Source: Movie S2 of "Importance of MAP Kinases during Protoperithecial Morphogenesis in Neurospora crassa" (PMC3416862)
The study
The authors examine gene-deletion mutants of the nine MAP kinases in three signalling cascades. They compare fruitbody development with the wild type, and also look at vegetative hyphal fusion, in which hyphae of one colony can join to each other.

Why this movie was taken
It belongs to a set examining vegetative hyphae of mutants in the osmoregulatory (OS) cascade. An earlier report had described a fusion defect in OS mutants, so the authors re-examined newer strains. By file order and caption this one is Δos-4 (strain FGSC18202), in which the gene for the MAP kinase kinase kinase OS-4 is replaced by a hygromycin-resistance cassette. It is a single greyscale panel of living hyphae, apparently differential interference contrast, with no fluorescent marker. The printed clock runs from 00:00 to 02:00, probably minutes:seconds, though the unit is not stated. There are 62 frames, so about 2 s apart if so. Scale bar 10 µm.

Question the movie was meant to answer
Are neighbouring hyphae of this mutant connected or separate, and how, if at all, do their contents move?

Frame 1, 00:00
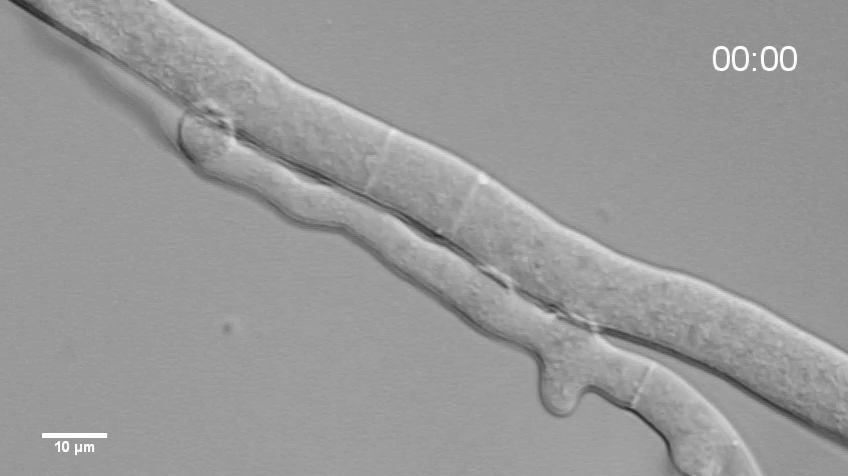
Two living hyphae of the Δos-4 mutant lie side by side, a trunk about 11 µm wide and a narrower, wavy neighbour. Each is a walled, turgor-pressurised tube packed with cytoplasm. In Neurospora, septa keep a central pore through which cytoplasm and organelles can pass (PMC4011870), and pressure differences can drive bulk flow. Where hyphae fuse, wall and membrane are remodelled into an opening that links the tubes into a network. OS-4 normally acts at the top of the OS-5/OS-2 osmoregulatory cascade, which helps adjust internal solutes to osmotic stress. The question is whether losing it prevents fusion, and moving organelles can serve as natural tracers.

Both hyphae look intact and filled with granular cytoplasm. Two septa about 15 µm apart cross the trunk, and one crosses the narrow hypha beyond its short, blunt side bulge, probably a young or stalled branch. At its other end the narrow hypha reaches a rounded, granule-filled profile about 8 µm wide that touches or overlaps the trunk wall. A dim, out-of-focus tube continues past this profile along the trunk, so the hypha may turn out of the focal plane here, or cross another hypha, instead of ending. It runs close to the trunk again near the bulge. These are candidate fusion sites, but a dark boundary separates the hyphae along much of their length, and overlap could mimic a junction. A single still cannot establish an open pore or flow; granules crossing between the hyphae would be the strongest evidence.

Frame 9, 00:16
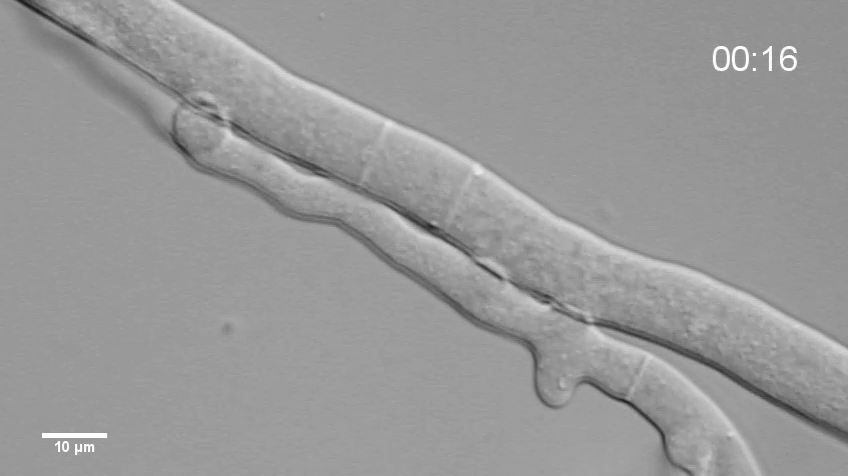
The cytoplasm of both hyphae stays mobile while their walls hold shape, so this strain can still keep its organelles moving inside turgid tubes. In the trunk beyond the second septum, most of the fine granular texture is rearranged from one time point to the next. A pale patch about 3 µm across, probably a vacuole or organelle cluster, is already held there: it is faint among the granules but recurs at the same spot in the hypha through the interval. Bulk flow, motor-driven transport and local jostling could all move the fine granules. At about 2 s sampling, I cannot follow single granules reliably enough to give a direction or speed, and the pair also shifts together by about 1.6 µm, which is not flow.

The side bulge behaves differently: a round organelle, probably a vesicle or small vacuole, is clear near its tip by 00:08 and remains there through 00:16. That fits a dead-end pocket outside any main stream. The bulge itself does not lengthen.

All three septa persist, but their pores cannot be resolved. The boundary between the hyphae also remains, and I see no granule cross at either candidate contact, so fusion is still undecided.

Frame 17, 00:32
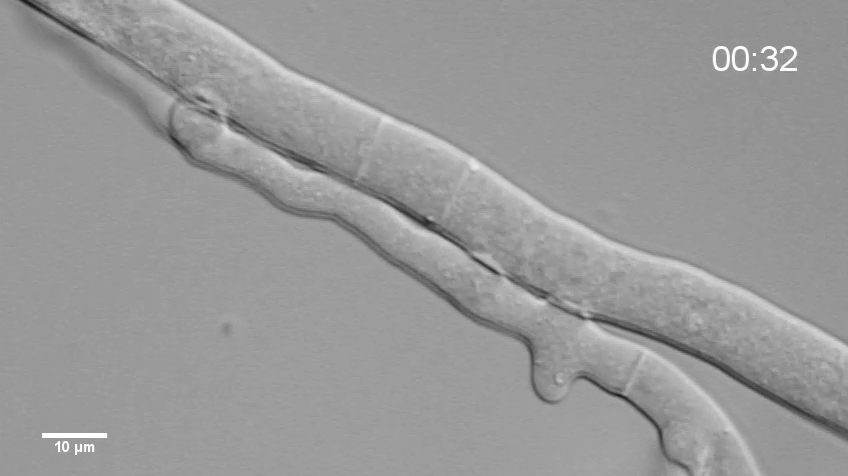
The trunk still keeps its small organelles moving, but some larger structures hold their place, which argues against its whole contents sweeping along as a plug. Beyond the second septum the fine granules rearrange repeatedly, while the pale patch roughly 3 µm across stays at the same spot in the hypha, as it has since the start. It moves with the drifting hyphae while a speck in the background stays put, so it belongs to the hypha and is not a fixed optical feature. It is probably a vacuole or organelle cluster held near the cortex. A second, fainter patch shows now and then about 5 µm farther along, clearest around 00:16 to 00:18, 00:26 to 00:28 and at 00:32. Slower flow, or flow confined to another depth, remains possible, and I still cannot assign the granules a net direction.

The side bulge retains its round organelle near the tip and does not lengthen, strengthening the reading of a quiet pocket with little through-flow. At both candidate contacts the boundary persists and no granule can be followed across, so the frames still give no evidence of exchange between the hyphae, and do not exclude a small or out-of-focus pore.

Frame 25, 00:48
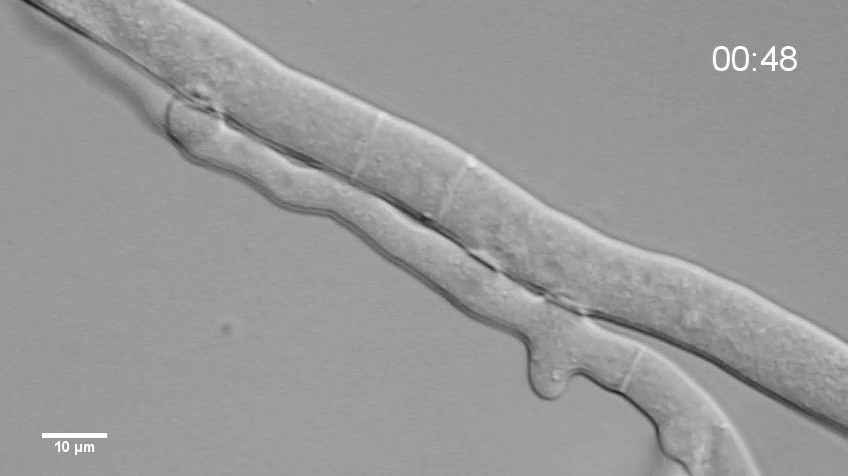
The trunk keeps turning over its small organelles while holding at least one larger structure in place. Well beyond the second septum, the fine granules form a new pattern almost every 2 s. The pale patch persists and at its sharpest, around 00:38 to 00:42, looks like a ring with a granular interior, which fits a vacuole or organelle cluster better than a passing clump. The fainter patch about 5 µm farther along recurs to about 00:42 and then is indistinct. Fading and return could reflect granules passing over these structures or slight focus changes. Anchoring to the cortex or cytoskeleton would explain their staying put, though neither is visible.

The narrow hypha also has mobile granules, including near the contact by the bulge, but none can be followed into the trunk. The bulge keeps its organelle and does not grow. Mobile contents within each hypha therefore do not yet show a connection between them.

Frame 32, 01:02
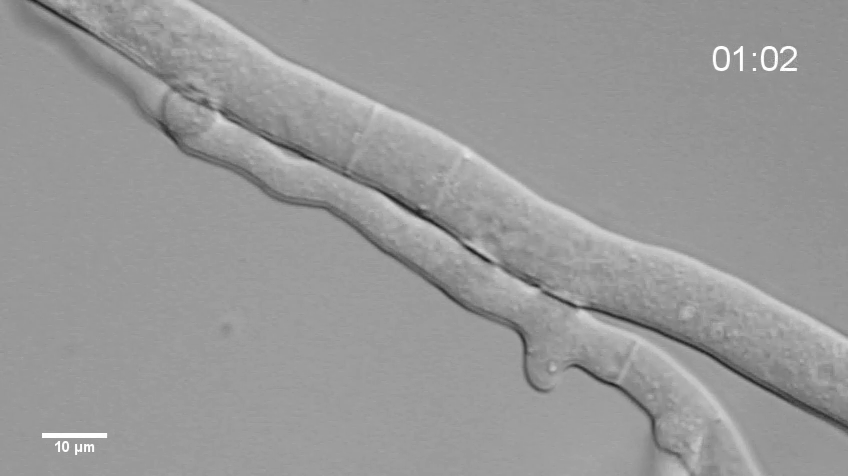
The trunk continues to hold large organelles in place while the smaller ones around them move. The first pale patch stays about 3 µm across and keeps its position in the hypha to 01:02, even as both hyphae drift together by about 1.3 µm. The second, fainter granular patch about 5 µm farther along comes back into view, at its clearest from 00:56 to 01:02. Its return to the same place fits a held vacuole or organelle cluster that granules or focus sometimes hide, better than a new arrival, and it gives no flow direction.

The contact by the bulge now looks less like a wide opening. From about 00:54 to 01:02 the dark boundary sharpens along the pair, including over most of the roughly 5 µm contact itself, probably because this plane comes into better focus. Only short pale gaps, about 1 to 1.5 µm long, stay in it, at the ends of the contact and a little farther toward the trunk septa, and they have been there since the start. A small pore could lie in such a gap, but closely pressed walls would look the same, and I cannot follow a granule across. The bulge still keeps its organelle without lengthening, so connection remains unproven.

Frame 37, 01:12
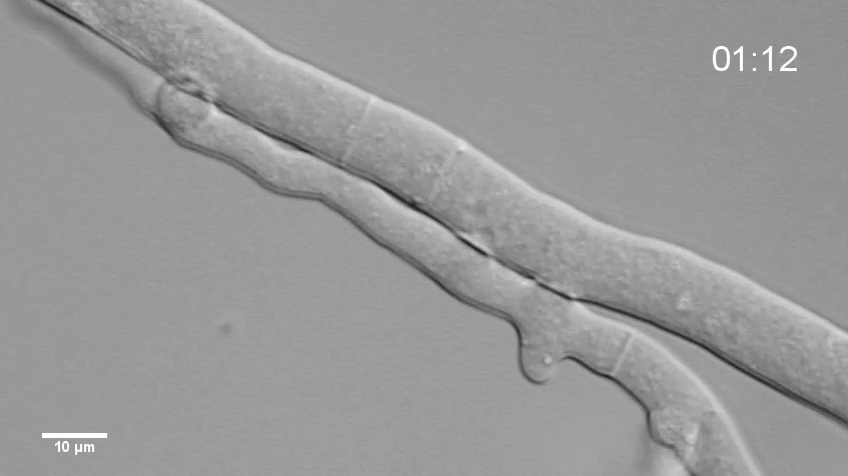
The trunk holds two large organelles in place while its fine granules keep moving around them. The second, fainter patch is hard to pick out among the granules from about 01:04 to 01:10, but its pattern stays at the same spot and shows plainly at 01:12, still about 5 µm beyond the first. That supports a vacuole or organelle cluster that is intermittently masked or leaves focus. The first patch persists, and both keep their places in the hypha as the pair drifts by about 1.4 µm. The mobile granules around them give no net direction.

At the contact by the bulge, a pale, rounded body lies beside the boundary at 01:06 and then becomes indistinct. It sits on the narrow hypha's side, and I cannot follow it farther, so it does not show passage through a pore. The bulge still retains its organelle without growing, and connection remains unproven.

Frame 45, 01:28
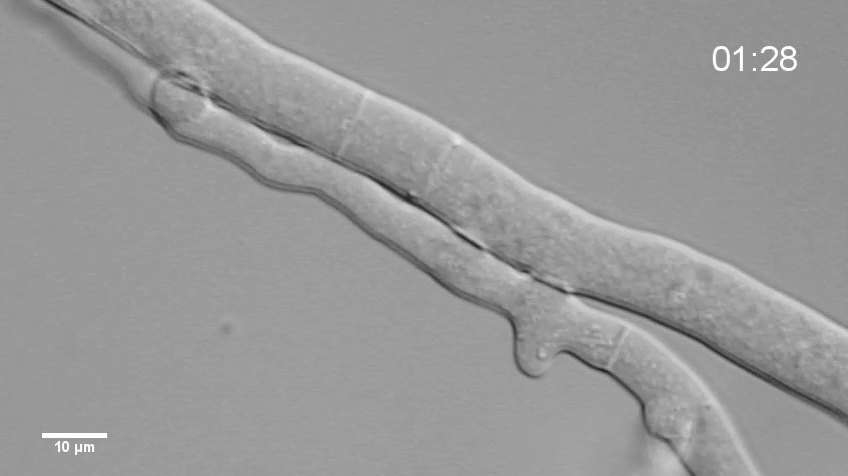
The narrow hypha now gives the clearest hint so far of movement along its own length, possibly through its septum. From 01:20 to 01:26, pale granules gather between the granular swelling farther along and the septum. At 01:28 a similar cluster appears on the other side, between the septum and the bulge, where the cytoplasm had looked smoother, and the far side thins in the same step. Passage through the central pore would explain this, as Neurospora septa commonly let organelles through. However, no granule can be followed across in these 2 s steps, and local regrouping or a focus change could look the same.

In the trunk, the first patch keeps its place while the fine granules rearrange, though it is weaker by 01:28. The second is masked briefly at 01:18 and shows again at its old spacing by 01:20 to 01:22, strengthening the reading of a held structure that is intermittently masked or out of focus.

The bulge still holds its organelle without lengthening. Any septal passage would link compartments within one hypha; exchange between the two hyphae remains unproven.

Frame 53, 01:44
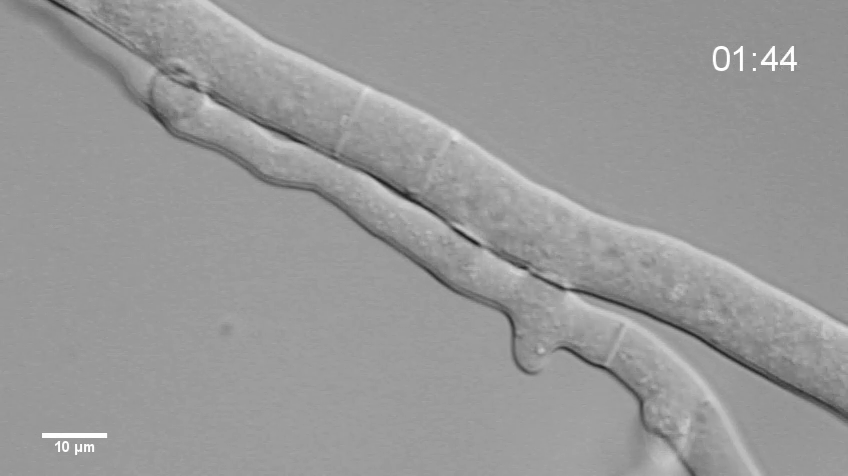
The narrow hypha clears the cluster that had appeared between its septum and the bulge, so this was mobile cytoplasm, not a structure settling there. Clearance is not immediate: granules stay prominent on that stretch through 01:38, in successive clusters that lie nearer the bulge from one time point to the next, at roughly 1 to 2 µm/s, and the stretch is fairly smooth only by 01:42. By 01:44 more granules show in the same hypha beyond the bulge, toward its rounded end. Movement through the septal pore and onward along the hypha would fit this order. So would dispersal or a change of depth, since no granule can be followed past the bulge. Granules remain on the far side of the septum, so any passage did not empty that compartment.

The trunk shows a directed step too: from 01:30 to 01:32 its fine granules beyond the second septum shift together toward that septum, at just under 2 µm/s. Its first patch stays put and is compact and bright around 01:34 to 01:38, and the second keeps its old spacing, as expected of held organelles amid moving ones.

The bulge keeps its organelle without growing. The cluster's loss could also reflect escape into the trunk, but no crossing is visible, so fusion remains unproven.

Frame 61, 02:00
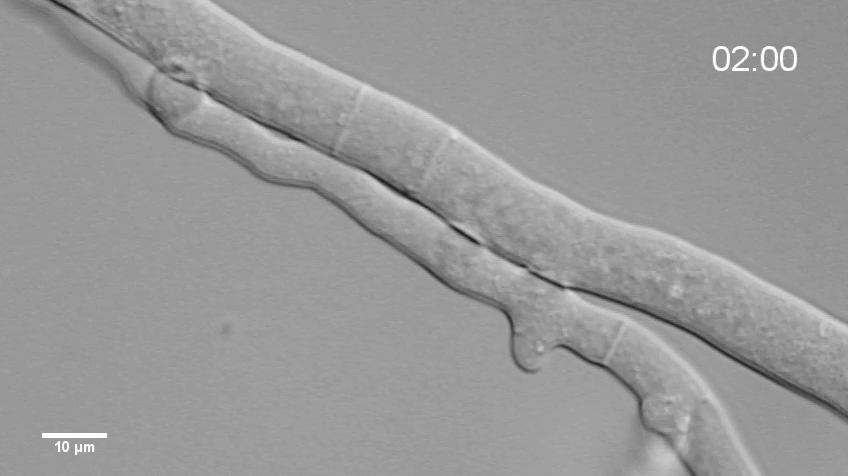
The narrow hypha repeats the sequence seen around 01:20 to 01:28, making passage through its septal pore more likely. At 01:44 to 01:48 pale granules crowd the far side of the septum while the bulge side is fairly smooth. By 01:50 to 01:52 granules appear on the bulge side, and at 01:54 some lie nearer the bulge. The far compartment thins at 01:50 and stays smoother to 02:00, a reciprocal change like the briefer one at 01:26 to 01:28. Small pressure differences could push cytoplasm through in pulses, though motor transport or a focus change remains possible, as no granule is caught in the pore.

The trunk now streams in a measurable direction. From 01:52 to 01:58 the fine granules more than about 20 µm beyond its second septum shift together toward that septum at about 1.5 to 2 µm/s, across most of the hypha's width. This is the same way along the pair as the clusters in the narrow hypha. The first patch, briefly ring-like at 01:46, and the fainter second one hold their places in this stream, which fits tethering.

The bulge keeps its organelle and never lengthens. The movie therefore ends with directed movement in the trunk and probable septal exchange within the narrow hypha. No granule is seen crossing between them, so these frames alone neither show nor exclude fusion for this Δos-4 pair.

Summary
Neurospora hyphae are turgid, walled tubes whose septal pores let compartments share cytoplasm; fusion would add openings between tubes. In this Δos-4 pair, both hyphae keep their shape and their contents stay mobile from 00:00 to 02:00. In the trunk, small organelles rearrange almost every 2 s, while a pale patch about 3 µm across, probably a vacuole or organelle cluster, holds its place in the hypha from the start to the end. A second, fainter patch keeps a spacing of about 5 µm from it, recurring from about 00:16 onward. The contents therefore do not sweep along as one plug. The fine granules nevertheless stream together toward the trunk septa at about 1.5 to 2 µm/s at 01:30 to 01:32 and 01:52 to 01:58.

In the narrow hypha, granules gather beyond the septum and then appear on the bulge side at 01:20 to 01:28, and again at 01:44 to 01:54. Each time the far side thins as the near side fills, making passage through the septal pore probable. The side bulge retains a round organelle and never lengthens. The 8 µm shift of the whole pair could be stage or specimen drift, so it is not evidence of flow.

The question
Partly answered. Cytoplasm moves within both hyphae, often as rearrangement without a measurable direction, but late in the movie the trunk streams toward its septa, and clusters in the narrow hypha move the same way along the pair. The narrow hypha's septum is the best candidate for passage between compartments, but of one hypha. Connection between the hyphae is unresolved from the frames. At the contact by the bulge the boundary darkens along most of its length once in focus (about 00:54 to 01:02), which argues against a wide opening there; gaps of only 1 to 1.5 µm remain. The rounded profile against the trunk holds mobile granules, but overlap or a turn out of the plane could explain it. No granule is seen crossing, yet 2 s sampling and a single focal plane could miss exchange. The authors' caption presents this movie as successful fusion revealed by streaming through fusion connections. The streaming seen here is compatible with that, but does not by itself locate the connection.

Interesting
First, the repeated exchange across the narrow hypha's septum suggests pulsed passage, perhaps driven by small pressure differences. Confidence is moderate: there are two episodes, the two sides do not follow each other clearly over the rest of the movie, and focus changes remain possible. Faster imaging with labelled nuclei or mitochondria, compared with wild type and with cytoskeletal inhibitors, could separate flow from motor transport.

Second, the trunk holds large structures amid streaming granules, suggesting tethering to the cortex or cytoskeleton. In Neurospora and the related Sordaria, much smaller Woronin bodies are held at the cortex, and in Sordaria protoplasm has been filmed streaming past them (PMC2690989). I am confident that the first patch stays put, fairly sure of the second, and their identity is a guess. Vacuolar dye, mitochondrial or nuclear markers and z-stacks would identify them; depolymerising microtubules or actin would test the anchor.

Third, two trunk septa lie only about 15 µm apart, against about 93 µm in mature leading hyphae of Neurospora (PMC4011870). The spacing is clear, but its meaning is not: it could reflect hyphal type, local stress, ageing or altered septation in this mutant. Septal spacing should be measured across many wild-type, Δos-4 and complemented hyphae, with and without osmotic stress.

